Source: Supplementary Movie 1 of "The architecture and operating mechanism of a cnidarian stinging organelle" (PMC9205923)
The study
The authors use live and super-resolution imaging, electron microscopy and gene knockdown to study the nematocyst, the stinging organelle of the sea anemone Nematostella vectensis. A nematocyst is a capsule holding a coiled thread (a shaft plus a long thin tubule), built inside a cell called a nematocyte.

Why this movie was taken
It follows dye labelling in a living nematocyte. The animal is transgenic: the nematogalectin promoter drives EGFP in nematocytes (green). Magenta is TRITC, an amine-reactive rhodamine dye; in the general protocol live larvae are soaked in it for 30-60 min, washed, and kept in dye-free medium for days. Single two-colour panel; live imaging of maturation was done on a spinning-disc confocal with a 100x objective. The red printed clock runs from 00:00 to 21:20 over 129 frames, about 10 min per frame if it reads hours:minutes, which is likely but not stated. Scale, body region and exact animal age are not given.

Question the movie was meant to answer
Does the TRITC signal associated with an EGFP-expressing nematocyte change over time, and if so, when and where?

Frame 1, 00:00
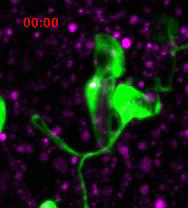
Nematocytes each build one stinging capsule inside a giant vesicle fed by the Golgi. In cnidarians generally, minicollagens and nematogalectin assemble into the wall and thread, the thread comes to lie coiled inside, and the capsule then hardens and loads poly-γ-glutamate, whose counter-ions draw in water and build the pressure that drives firing. The nematogalectin promoter fills these cells with cytosolic EGFP, so a membrane-bound capsule should appear as a space that excludes it. TRITC reacts with amines, so its signal depends on both where the dye can reach and which proteins it can bind; following it tests whether the capsule or thread becomes labelled as the organelle develops.

At the start, the central nematocyte wraps its cytoplasm around a long, EGFP-poor compartment, probably the capsule, with only faint, diffuse TRITC along it and no clearly labelled shaft or coil. One intense TRITC spot lies in the EGFP-rich cytoplasm beside it, possibly a dye-laden vesicle or Golgi-derived store, though overlap in depth is possible. A brighter EGFP-positive neighbour holds its own small EGFP-poor region and appears continuous with a thin, branching process resembling a neurite. The scattered TRITC puncta outside these cells are probably dye taken up by surrounding tissue. One frame cannot establish the capsule's stage.

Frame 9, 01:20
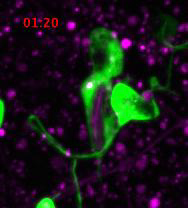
The central nematocyte's capsule now carries a resolvable internal pattern. TRITC forms lengthwise streaks, most clearly one narrow stronger line, inside the EGFP-poor compartment. The line could be a thread shaft lying along the capsule axis or a capsule wall seen edge-on; this view cannot separate them. It is visible by 00:10 and about 40% brighter than at 00:00 by 00:30, then changes little to 01:20, while surrounding puncta keep their brightness. So quick a first step probably owes something to tilt or better focus, so some labelling was already present at 00:00, but early dye incorporation could contribute.

The intense TRITC spot stays at the same shoulder of the cell as the tissue shifts, which favours a store inside this nematocyte over chance overlap, though it shows no visible transfer to the capsule. In the EGFP-positive region above, the dark area vanishes and returns, consistent with movement through focus. The neighbour and its branching process persist, giving no sign of discharge or major remodelling.

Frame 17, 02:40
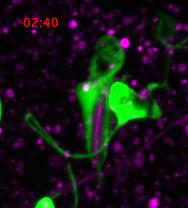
The central nematocyte slides its capsule toward the process-bearing, basal end of the cell while dye builds up inside it. Relative to the surrounding tissue and the nearly stationary neighbour, both ends of the TRITC line move basally, by about a third of the line's length since 01:20, so that the capsule now passes beneath the neighbour's process and cytoplasm fills in above it. The line bends and blurs around 01:40, then re-forms straight by 02:00. It is about a third brighter than at 01:20 while the puncta outside do not brighten, which favours real TRITC incorporation into the capsule over a general change in signal. Shaft versus edge-on wall remains unresolved. The intense TRITC spot stays at the cell's shoulder, without visible transfer.

The EGFP-positive lobe above narrows, widens again, and by 02:40 is rounder around several dark spaces, joined by a slimmer neck. Those spaces are probably vesicles or vacuoles that exclude EGFP. Soft cytoplasm probably deforms around the moving, stiffer capsule; whether this lobe belongs to the same cell is unsettled.

A thin EGFP-positive extension below the capsule is now clearer, suggesting the central nematocyte has its own basal process crossing the neighbour's. The faint cell beyond that neighbour reshapes its process tip from a rounded bulb to a flatter one, possibly neurite-like motility.

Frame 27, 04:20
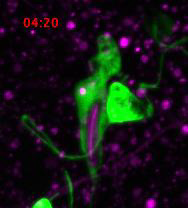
The central nematocyte continues to load TRITC into its capsule while its soft cytoplasm rearranges around it. The main TRITC line sharpens from 03:00 and gains about a fifth in brightness by 04:20, gradually rather than in a step, although the puncta outside are fading slightly. It runs inside the EGFP-poor compartment with dimmer TRITC on both sides, which now modestly favours an axial shaft over an edge-on wall. The capsule also creeps a little further toward the basal process, so the basal slide has slowed. The shoulder spot is not seen to empty or move toward the capsule, although it is close to the brightest the display can show, so a small loss would be hidden.

The upper lobe loses its large EGFP-poor space between about 03:30 and 04:00, then narrows as its neck thickens. This continuity strengthens the case that it belongs to the central cell; the vacuole may have shrunk or moved, or left the focal plane. Below the capsule, the cytoplasm tapers into the basal process, supporting its assignment to this cell.

The bright neighbour holds its pointed lower corner until 03:50, then blunts by 04:20 as its link to the thin process fades. It probably pulled in cytoplasm or rotated; severing is not shown, because the process remains in place.

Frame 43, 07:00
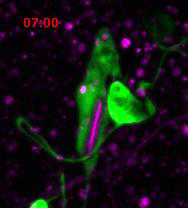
The central nematocyte's capsule gains TRITC steadily and now shows one well-defined axial line. The line is about a third brighter than at 04:20, and the signal summed across the capsule's width also rises, by about a quarter, while puncta outside the cell fade; so dye is being added to the capsule, not merely gathered into a narrower line. Through about 05:40 the signal is a broader band of weaker parallel streaks; by 06:10 it is a single narrower line with dimmer TRITC on both sides inside the EGFP-poor compartment, which further favours a shaft. Shaft proteins may be condensing or becoming better aligned as they take up label. The shoulder spot still shows no visible transfer.

The capsule reverses direction. It reaches its most basal position at about 05:20, then slides back toward the apex by about a fifth of the line's length between 05:30 and 06:00. The cell's neck thickens until the upper lobe and body form one tapering mass, confirming cytoplasmic continuity more convincingly than before, and the capsule stays straight as this soft cytoplasm redistributes.

The neighbour draws out a new lower point, and its link to the thin process is visible again from 04:50; the earlier fading was therefore temporary, not lasting retraction.

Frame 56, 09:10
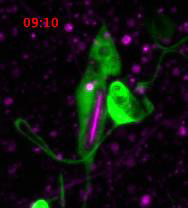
The central nematocyte's shaft labelling approaches a plateau while the cytoplasm above it reshapes. The axial TRITC line brightens a little further to about 08:00 and then levels off, at more than twice its brightness at 00:30, although the puncta outside have faded by about a third over the same time. Around 08:30 to 08:40 the line dims by about a fifth and lengthens slightly as the capsule swings more upright and slips toward the apex; both recover by 08:50, so tilt or focus probably explains the dip. By 09:10 darker gaps separate the line from a faint TRITC outline that closes around the capsule's lower end. Seeing axis and margin together makes a shaft much more likely than an edge-on wall.

The intense TRITC spot shifts inward from the cell margin just after 08:00, revising its earlier fixed position. It is probably a mobile vesicle or store, still without visible transfer to the capsule.

The upper end draws out into a point, and an EGFP-poor space opens in the neck at about 08:30, then partly refills. This is probably a transient vacuole or indentation, so the neck's thickening was reversible.

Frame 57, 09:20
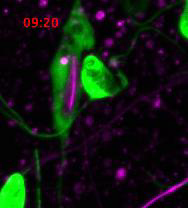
The nematocytes do not migrate or visibly fire in this interval. The central cell, its neighbour, the intense TRITC spot and the surrounding puncta all shift together by about the same amount, so either the animal moved as a block or the field was recentred.

Within that shared movement, the central capsule slips toward the cell's apex: both ends of its TRITC line move by roughly a fifth of the line's length, bringing its upper end level with the intense spot, which itself stays put. The line looks slightly bowed, a little longer and dimmer in its upper part, and lies nearer the neighbour-facing side, with a broad, faint TRITC band on the other. The same combination appeared at 08:30, so the capsule probably tilts as it slides, and the dimming need not mean dye loss. The off-centre position slightly weakens the case for an axial shaft, without restoring the edge-on wall as the better reading.

The shift also brings in a long, strongly TRITC-labelled filament without obvious EGFP, possibly a thread or capsule from another nematocyte. It was outside the earlier view, so its appearance is not evidence of discharge. More of the bright EGFP cell below is exposed, and it shows no clear labelled shaft in this plane.

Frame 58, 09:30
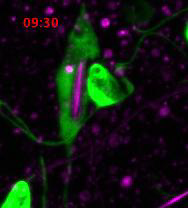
The central nematocyte keeps its labelled capsule near the cell's apex, after a further small slip in that direction since 09:20. The TRITC line is straight again and visible to its upper end, beside the intense spot, with narrow, dimmer margins on both sides inside the EGFP-poor compartment. The bowing at 09:20 was therefore probably a brief change in orientation, and some support for an axial shaft returns. The line remains dimmer and slightly longer than at 09:10, and broader in its lower half, so the capsule has not returned to its earlier tilt and no new dye gain shows.

The cytoplasm above the capsule also changes. Two EGFP-poor spaces give way to a more even EGFP signal, leaving a small dark space near the tip. Vacuoles probably moved or left the focal plane; ten minutes is short, but collapse cannot be excluded. The intense TRITC spot remains separate from the capsule.

Cells, puncta and the distant TRITC filament again shift together, so this shared part of the motion is movement of the animal or field rather than nematocyte migration or firing.

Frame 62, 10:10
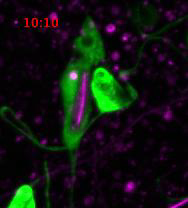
The central nematocyte keeps a narrow TRITC-labelled shaft inside its capsule and lets the capsule drift back a little toward the basal process, by roughly an eighth of the line's length. From 09:50 the line thins and bows slightly, and by 10:10 it lies nearer the neighbour, with a broad band of dim TRITC on its other side. It ends short of the capsule's lower tip, where faint TRITC continues around it. A shaft within a wider, weakly labelled capsule explains this better than an edge-on wall. The off-centre bow repeats the 09:20 view, so tilt is likely, though a shaft lying slightly curved is possible. No net dye gain is clear.

The soft upper cytoplasm notches at the neck by 09:40, smooths into a taper by 10:00, then notches more deeply by 10:10. A round EGFP-poor space returns near the tip, probably one persistent vacuole moving through focus, which argues against collapse at 09:30.

The neighbour's lower corner now visibly continues into a thin strand along the central cell's base, supporting the idea that the looping process is the neighbour's.

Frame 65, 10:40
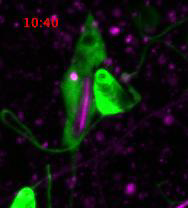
The central nematocyte shifts its capsule toward the basal process while its soft upper cytoplasm fills out. The capsule first slips slightly toward the apex at 10:20; then, by 10:30, both ends of the TRITC line move basally relative to the intense TRITC spot by about a fifth of the line's length, and they stay there at 10:40. Much of this undoes the apical slips seen from 09:20, so the capsule moves to and fro rather than in one direction. The line keeps nearly the same length, so the capsule probably slides as a rigid unit, pushed or pulled by the cytoplasm, although some tilt remains possible. Dim TRITC again flanks the line on both sides, so the one-sided view at 10:10 was temporary and a shaft inside a wider capsule still fits best. The line is no brighter.

The neck's deep notch is gone by 10:20, and the apex then lengthens into a sharper point. The round EGFP-poor space persists throughout, favouring one stable vacuole or vesicle.

The neighbour's strand now runs around the central cell's base into the loop, strengthening its assignment to the neighbour.

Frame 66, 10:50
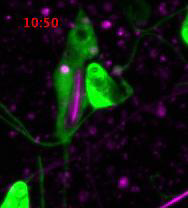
The central nematocyte holds its capsule steady, and the basal slide seen before 10:40 does not continue. The TRITC line keeps its length and its distance from the intense TRITC spot while both move with the neighbour and surrounding puncta, so this is bulk movement of the animal or field. The line is slightly crisper, with dim margins still flanking it and continuing below its end. That fits a shaft within a wider capsule, but shows no clear dye gain.

The soft apex shortens slightly, and a TRITC punctum beside it moves with it, while the round EGFP-poor space persists, again consistent with one stable vacuole or vesicle. A second TRITC punctum now overlaps EGFP at the neighbour-facing corner of the upper cytoplasm. It may be a vesicle entering focus or the nearby outside punctum shifting over the cell; uptake is not established.

The field shift exposes more of the straight TRITC filament and another EGFP-positive cell, so neither is evidence of firing or new expression.

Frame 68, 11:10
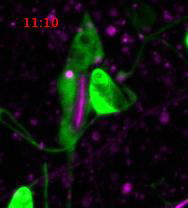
The central nematocyte keeps its capsule stable while its soft upper cytoplasm changes shape. Cells and surrounding puncta shift together, so most of the displacement belongs to the animal or field. The TRITC line keeps its length and stands slightly more upright, with dim labelled margins on both sides. That again fits a shaft inside a wider capsule, with no dye gain and no transfer from the intense spot.

The neighbour-facing corner of the upper cytoplasm sharpens and extends basally, probably through cortical deformation. The TRITC punctum there moves with it and dims. The outside punctum remains separate, which argues against my suggestion that it had moved over the cell; the overlapping one may be a vesicle or surface-attached dye. The round EGFP-poor space persists but looks slightly smaller, within what a focus change could produce.

The EGFP-positive process tip beyond the neighbour flattens and separates from a TRITC punctum it had overlapped, so that overlap does not establish dye inside the process.

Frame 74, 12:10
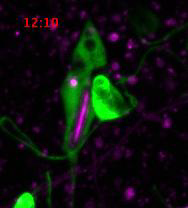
The central nematocyte moves its capsule further toward its basal process, resuming the slide that had paused at 10:50. Most of this happens by 11:30: both ends of the TRITC line shift basally relative to the intense TRITC spot and the neighbour, while the line keeps nearly its full length and leans more. The move largely restores the position held at 09:10, before the apical slips. The capsule probably slides as a stiff rod through soft cytoplasm, driven by cell deformation or cytoskeletal forces, although rotation contributes. EGFP-filled cytoplasm occupies the space left above it and now borders the capsule on both sides.

From 11:40 the line becomes straighter and more evenly strong, within dim TRITC margins that close around the basal end, supporting a shaft inside a wider capsule. Its brightness regains about the level of 09:00, so flatter orientation probably explains the recovery. Puncta outside have meanwhile faded by nearly a fifth, so the shaft holds its dye better than they do or is still gaining some.

The round EGFP-poor space above becomes sharper, making real shrinkage at 11:10 less likely. A second one at the neck comes and goes, and is present at 12:10, probably another vacuole moving through focus. The TRITC punctum at the upper corner disappears, with no visible transfer to the capsule.

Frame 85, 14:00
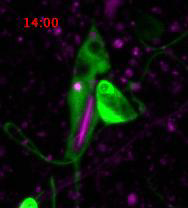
The central nematocyte keeps its capsule in place, so the basal slide reported by 12:10 has stopped: both ends of the TRITC line keep nearly the same spacing from the intense TRITC spot. The line stays strong until about 13:40. By 14:00 it is dimmer, with a broader weak band beside its lower half. This resembles earlier reversible views, so slight tilt or defocus is more likely than dye loss, and nothing suggests transfer from the spot.

The soft cytoplasm above the capsule is remodelled more. The neck's EGFP-poor space fades by 12:30 and returns larger by 14:00, while the neighbour-facing corner rounds into a lobe and the neck narrows. A vacuole may be moving through focus as the cortex deforms. The round space above persists.

The neighbour keeps an EGFP-rich base and a dimmer interior, with a small ring at its top, perhaps a vesicle. EGFP is fading across the field, which lowers the contrast inside this very bright cell, so redistribution of its cytoplasm is not established. No TRITC-labelled shaft appears in it, so labelling differs between these nematocytes in this view.

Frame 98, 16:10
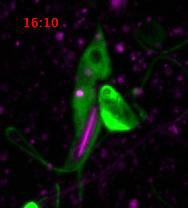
The central nematocyte moves its capsule slightly toward the basal process again, mainly between 15:00 and 15:50, after the pause at 14:00. Both ends of the TRITC line gain distance from the intense spot and the neighbour's top, so sliding explains this better than shortening, though small reversals suggest cell deformation or tilt contributes. The line regains its strength at 14:30, supporting brief defocus at 14:00, then wavers and is crisper again around 15:50, with dim margins either side. These reversible changes fit orientation or focus. The line as a whole stays strong while puncta outside continue to fade.

The neck's EGFP-poor space persists to 14:40, then EGFP fills that region by 15:00. A faint TRITC punctum appears there at the cell margin and lies well inside the cell's outline by 16:10. It is probably a moving vesicle or surface-attached dye passing over the cell; uptake is not established. It is not seen to merge with the intense spot or reach the capsule. The round apical space persists while the tip draws out, favouring a stable vacuole within deformable cytoplasm.

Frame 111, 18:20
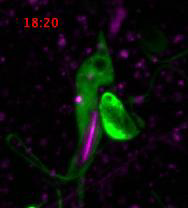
The central nematocyte stops sliding its capsule toward the basal process, and its soft cytoplasm reshapes around it instead. The TRITC line keeps its length and nearly its spacing from the neighbour while turning slightly more upright. It stays narrow with dim margins, showing no clear dye gain.

On the side away from the neighbour, the cytoplasm pinches inward beside the upper capsule at 17:40, leaving bulges above and below. It fills again by 18:00 and is smooth by 18:20. Cortical contraction probably displaced cytoplasm along the stiff capsule, though rotation could contribute. The intense spot now sits at the cell margin, largely because that margin drew inward.

The fainter punctum stays within the neck's outline through a brief EGFP dimming at 16:50, favouring a vesicle in or attached to the cell; it joins neither spot nor capsule. The apical round space persists.

The neighbour's angular base becomes rounded, still without a labelled shaft. The elongated TRITC body beyond the apex, previously cut off by the field's edge, comes further into view as the tissue drifts; it is possibly another nematocyst, and firing is not shown.

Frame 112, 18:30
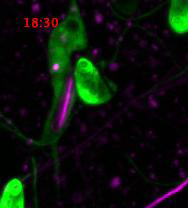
The central nematocyte keeps its labelled shaft and moves with its neighbours, so the large displacement is bulk motion of the animal or a recentred field. The TRITC line keeps its length and its spacing from the neighbour, so basal sliding has not resumed. Dim TRITC now forms a wider band on the side away from the neighbour and continues around the capsule's basal end. This again fits a shaft inside a wider capsule seen at a slight tilt, without dye gain.

The soft cytoplasm changes more. The upper part stretches slightly, carrying the round apical space and the fainter punctum away from the intense spot. That spot lies inside the cell's outline again as the margin beside it bulges, while the cytoplasm just below it narrows and dims. Cortical contraction could shift cytoplasm this way, though focus may contribute; dye transfer is not visible.

The bright EGFP cells exposed by the shift, like the neighbour, show no TRITC-labelled shaft, probably reflecting another developmental stage or capsule type. The re-exposed TRITC filament is not evidence of firing.

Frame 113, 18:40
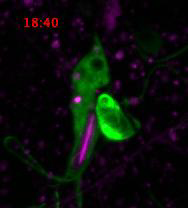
The central nematocyte keeps its capsule in place while its soft cytoplasm recovers from the stretching and pinching seen at 18:30. The apex and round apical space move back toward the cell body, and EGFP-filled cytoplasm again occupies the narrowed region below the intense TRITC spot. Pressure-driven flow after brief cortical contraction could do this, though rotation may contribute. The quick reversal argues against lasting remodelling. The apical space looks darker and larger, probably from better focus on a stable vacuole.

The fainter TRITC punctum moves from inside the neck's outline to the margin away from the neighbour. It may be a mobile vesicle or dye attached to the surface; this path weakens the evidence for uptake.

The TRITC-labelled shaft keeps its length and its spacing from the neighbour. Its upper half is dimmer, and the one-sided band shrinks back to narrow margins, which fits a change in tilt rather than dye loss. Most of the overall displacement is shared with surrounding puncta, so neither migration nor firing is shown.

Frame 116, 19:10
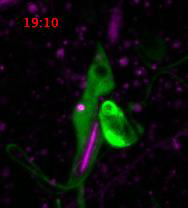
The central nematocyte draws in its soft upper cytoplasm on the side away from the neighbour while its capsule stays straight. The shoulder above the intense TRITC spot flattens gradually to 19:00, then retracts more sharply by 19:10, leaving a slanting neck. Over the same interval a bulge fills out just below the spot. Local cortical contraction probably pushes cytoplasm toward the capsule, although rotation could add to the change. The round apical space persists, consistent with a stable vacuole.

The fainter TRITC punctum loses its EGFP overlap as the shoulder withdraws, leaving a dim signal along or just outside the margin by 19:10. This favours surface-attached dye or neighbouring tissue over a vesicle within the nematocyte.

The TRITC-labelled shaft looks narrower and crisper between dim margins. Its basal end barely changes spacing from the intense spot, so no further sliding is evident. Better alignment or focus could explain the sharpening; dye gain, transfer from the spot and firing are not shown.

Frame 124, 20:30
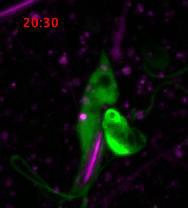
The central nematocyte pushes cytoplasm back into the shoulder it withdrew by 19:10, while its shaft stays in place. The slanting neck refills from about 19:40, and the bulge below the intense TRITC spot eases. Relaxation of a local cortical contraction would fit, with some rotation possible.

Faint TRITC puncta return with this cytoplasm: one appears inside the neck at 20:00 beside an EGFP-poor patch, then two lie along the refilled shoulder. They may be vesicles, or dye on an overlying surface, so my preference at 19:10 for surface dye or neighbouring tissue is no longer secure. None reaches the capsule.

The shaft dims briefly in its upper part at 19:40 and recovers, keeping its length and its spacing from the intense spot. Stable labelling explains this better than dye gain or loss.

The neighbour keeps bright cytoplasm at its top and base around a dimmer interior, with a dim region on the far side enclosed by a thin EGFP margin. This arrangement has become steadily easier to see as its very bright EGFP fades, so a persistent EGFP-poor compartment, probably a capsule or vacuole, is more likely than one newly formed or turning into view. Some signal I assigned to a process tip beyond it could belong to this cell.

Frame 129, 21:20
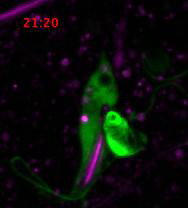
The central nematocyte ends the movie with its capsule and labelled shaft stable. The axial TRITC line stays narrow between dim margins and keeps its length and nearly its spacing from the intense spot, so neither sliding, firing nor visible dye transfer occurs in this interval. Across the whole movie, this cell's capsule went from a faint, diffuse TRITC signal to one strong axial line, rising steadily to about 08:00 to 09:00. The line is now only slightly dimmer than at that plateau, although puncta outside have lost more than half of their brightness. Orientation or compaction alone would not raise the total signal in this way, so the capsule took up or received more TRITC-labelled material, mostly into the shaft.

The round apical space becomes darker and more sharply bounded from 20:40 and stays so, supporting a stable vacuole coming into better focus. The faint shoulder puncta remain with the cytoplasm without reaching the capsule.

The neighbour keeps its bright rim and dim region, favouring a real EGFP-poor compartment, but its thin far margin becomes patchy by 21:20, probably from tilt. It still shows no TRITC-labelled shaft, so labelling differs between these cells, perhaps with capsule stage or type.

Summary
A nematocyte builds its stinging capsule inside a large secretory compartment while the surrounding cytoplasm, filled here with EGFP, remodels around it. At 00:00 the central cell encloses a long EGFP-poor compartment, probably the capsule, with faint, diffuse TRITC. Lengthwise streaks appear by 00:10–01:20, strengthen steadily, and resolve by about 06:10 into one axial line, probably the thread's shaft. Brightening levels off at about 08:00–09:00. At 09:10 dim TRITC flanks the line and closes around the capsule's basal end. The line persists to 21:20, with brief dips that fit tilt or focus.

The capsule slides to and fro along the cell: basally between about 01:30 and 05:20 by nearly half the line's length, back toward the apex from 05:30 to 09:40, then basally again in steps (10:30, 11:30, 15:00–15:50). The upper cytoplasm changes from a broad lobe to a pointed apex, with reversible notching and bulging that suggests cortical contraction. The bright neighbour shows no labelled shaft. Neither cell visibly fires; the large jumps at 09:20 and 18:30 are shared by the whole field.

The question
Yes. TRITC inside the central nematocyte's capsule increases, and most of the rise comes in the first 8–9 hours (if the clock reads hours:minutes). The axial line more than doubles in brightness between 00:30 and 09:00 (about threefold from 00:00, where focus adds to the difference), and the signal summed across the capsule rises about 1.7-fold from 00:30. Puncta outside fade by about a third over that time, so neither a general brightening nor compaction alone explains it. The gain is smooth through several tilts and slides, each of which changes the line by about a fifth at most and reverses. It is concentrated in the axial line, with only faint label at the capsule's margin. After about 13:00 the line declines slightly while the puncta go on fading, so incorporation continues slowly or the shaft keeps its dye unusually well.

The shaft reading is supported by other movies of this study: in TRITC-labelled polyps, discharged threads have a strongly labelled shaft and a dimmer tubule, and intact capsules contain a bright rod. The route remains open: free dye may reach newly exposed amines, or labelled proteins may be secreted into the capsule and condense on the shaft. In Hydra, another thread protein, NOWA, condenses gradually onto the thread inside the capsule [PMC10014300]. No delivery from the intense spot is seen, though it is too bright for a small loss to show. One plane of one cell cannot define a stage-specific window.

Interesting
1. The capsule ends close to where it already lay at 04:20, after travelling apically and back, while the neighbour stays still. The cell may shuttle a stiff capsule as it reshapes. I am confident of the movement, not of its motor; 3D imaging with membrane and actin markers, plus acute actin or microtubule inhibition, would test it.

2. The neighbour keeps an EGFP-poor region without a labelled shaft; it becomes clearer over time largely because its very bright EGFP fades. It may hold a capsule of another stage or type, or one not accessible to dye. Confidence is low; volumetric tracking followed by minicollagen staining or electron microscopy of the same cell would test it.

3. A looping, neurite-like process, probably the neighbour's, persists beneath the central cell throughout. Nematostella cnidocytes bear branching neurite-like processes [PMC11193195], and its nematocytes receive synaptic input from neurons and spirocytes [PMC7250568], so this one might carry signals. I am confident that it persists, moderately sure of its owner and unsure of its function; sparse membrane labelling, synaptic markers and calcium imaging would test this.

